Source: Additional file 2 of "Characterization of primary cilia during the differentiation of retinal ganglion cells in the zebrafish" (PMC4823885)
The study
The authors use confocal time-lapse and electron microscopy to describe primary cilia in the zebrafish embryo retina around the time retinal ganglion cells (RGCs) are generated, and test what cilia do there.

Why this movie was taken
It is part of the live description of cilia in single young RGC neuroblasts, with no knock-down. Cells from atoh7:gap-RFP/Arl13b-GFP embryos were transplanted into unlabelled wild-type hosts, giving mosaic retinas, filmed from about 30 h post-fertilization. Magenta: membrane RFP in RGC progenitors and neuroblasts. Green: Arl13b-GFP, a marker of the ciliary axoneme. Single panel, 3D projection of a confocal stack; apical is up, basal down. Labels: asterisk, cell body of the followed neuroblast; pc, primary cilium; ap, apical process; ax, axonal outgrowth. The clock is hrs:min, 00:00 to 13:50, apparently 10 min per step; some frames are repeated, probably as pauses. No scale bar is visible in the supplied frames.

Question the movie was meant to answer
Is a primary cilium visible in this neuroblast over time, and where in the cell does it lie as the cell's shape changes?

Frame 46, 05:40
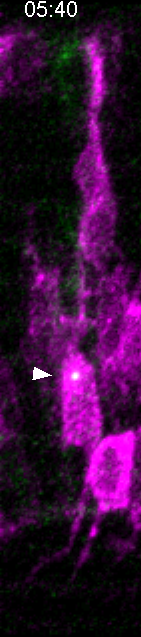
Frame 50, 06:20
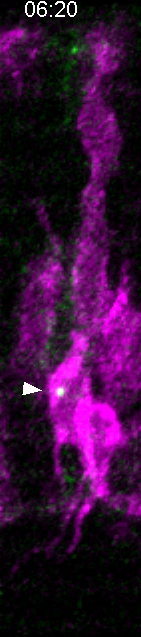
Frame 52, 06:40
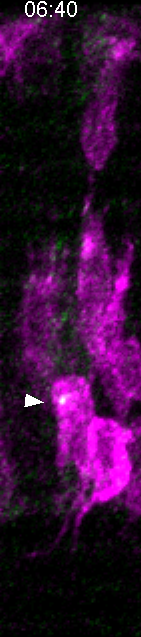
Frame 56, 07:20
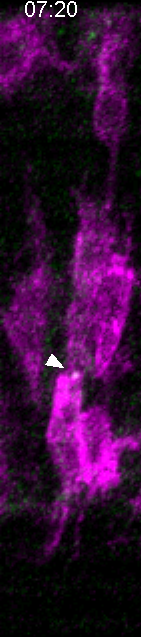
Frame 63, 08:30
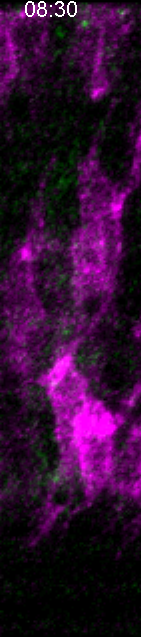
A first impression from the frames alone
The cilium roams around the soma before settling at the apical pole. Seen: the Arl13b spot is near the apical pole at 05:40, at mid-soma at 06:20, on one lateral edge at 07:00, at the pole at 07:20, on the edge beside the basal neighbour at 07:30, and on the opposite edge at 08:00. The soma stays roughly in place. Known from other work: centrosomes of normal ganglion cells were described as mostly static and apical. Inference: there may be a transient unpolarised phase of centrosome positioning while the axonal side stays fixed. Cell rotation could give the same picture.

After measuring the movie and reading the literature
Cilium leaves the top of young neuron
After a newborn retinal ganglion cell pulls in its apical arm, its tiny cilium shifts between the top, the sides and the middle of the cell body for a few hours, which the authors of the source paper already describe and chart; whether the cilium moves by itself or the cell contents turn with it is untested.

The finding is real in the main, narrower than written, and already published by the authors from this dataset.

A cilium might be expected to stay at the apical pole of a young ganglion cell, opposite the axon. In this one cell it does not. The Arl13b spot is clear of background through frames 46-62, with no splice or brightness jump. Against the soma it lies a fifth of the way down at 05:40, a third at 06:20, at the left edge 0.4 down at 07:00-07:10, at the top at 07:20, on the right at 07:30, just over halfway at 07:40, then in the apical part again, 0.12-0.28 down, from 07:50 to 08:20. But it enters the basal half in only 1 of 12 measured frames, and that spot lies on the border with the neighbour. 'Roams around the soma' is thus too wide for this window; it leaves the pole and changes side. An earlier excursion at 04:20-05:20 (depth 0.35-0.54) was missed; there the dim nucleus-like region seems to stay basal to the spot. 'Settling' spans a gap from about 08:30 in which the spot cannot be found.

Does the cilium move by itself? The test is mixed. The brightest membrane patch parts from the spot in 3 of 17 frames and stays within 16 px in 14. In Additional file 5 it stays within 15 px in 12 of 13 marked frames. A joint shift of cilium and internal membrane, or some turning of the cell, is therefore not excluded, though the axon stays basal. One jump, 07:10 to 07:20, could be loss and re-formation, as the spot is dimmest then. Centrosome, nucleus and depth are not available.

Of three movies covering the phase after retraction, counting this one, two show the loss of apical position: this one and Additional file 5, where the spot is in the basal half in 7 of 13 marked frames. Additional file 4 shows apical loss and return instead; Additional file 3 ends too early.

The paper says cilia in half the cells 'transiently lost their apical localization, occupying apparently random positions around the cell body'. Fig. 4 scores 11 of 19 cells so (my count), and its row 11 fits this movie. Fig. 5e shows another cell; Fig. 3b stops before the event. The Discussion already links it to laminin loss, where centrosomes wander although wild-type ones were static and apical. Extending the result from cilium to centrosome is inference. Nothing new is left in the finding as written.

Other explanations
1. Whole-cell turning or a joint shift of contents: for, patch and spot stay together in 14 of 17 frames here and 12 of 13 in Additional file 5; against, they separate in f55, f56, f58, the axon stays basal, and the dim nucleus-like region stays basal in f38-44 (by eye). Rigid turning about 0.15; joint shift of cilium and membrane pool is compatible with the main reading and not separable from independent movement. 2. Neighbour's spot: f58 lies on the bright shared border and cannot be assigned; about 0.3 for f58, 0.05 for the whole. f58 is also the only basal-half point in the window. 3. Projection: a cilium on the front or back face of a tilted soma can look mid-soma; contributes, cannot be removed without the stack, but does not explain edge positions. 4. Loss and re-formation, not movement: spot dimmest at f55-56 (132-134 against 238-249 at f46-50) just at the 43 px jump; not excluded for that step.

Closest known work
Nearest: PMC4823885, the source (opened): same observation, same movie and same laminin comparison; nothing is left as new in the finding. PMC3087191 (opened): centrosomes in wild-type ganglion cells static and apical in vivo, mobile in culture and in laminin alpha1-deficient retina; differs in marker (centrin) and in no movement seen in wild type. PMC1636330 (opened): centrosome stays at the tip of the retracting process in 20 of 20 cells; earlier phase. PMC7252506 (opened): chick neural tube, retained Arl13b particle becomes a cilium on its way to the cell body; the passages read do not describe roaming.

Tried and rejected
My first reading, that the apical RFP patch argues against rotation, does not hold generally: 3 of 17 frames for, 14 of 17 neutral or against; extending the test to f38-44 and Additional file 5 showed this. Automatic spot search failed in f51 and is not trustworthy in f63-70. RFP patch in f50 fell on the neighbour. Row edges leaked into the neighbour (f55) or stopped short (f58), so lateral fractions are not used. In Additional file 5, soma segmentation merges with the cell above from about f42, and unmarked frames may not be cilium; only arrowheaded frames are counted, f44 among them, whose depth is uncertain. Three-dimensional tracking impossible.

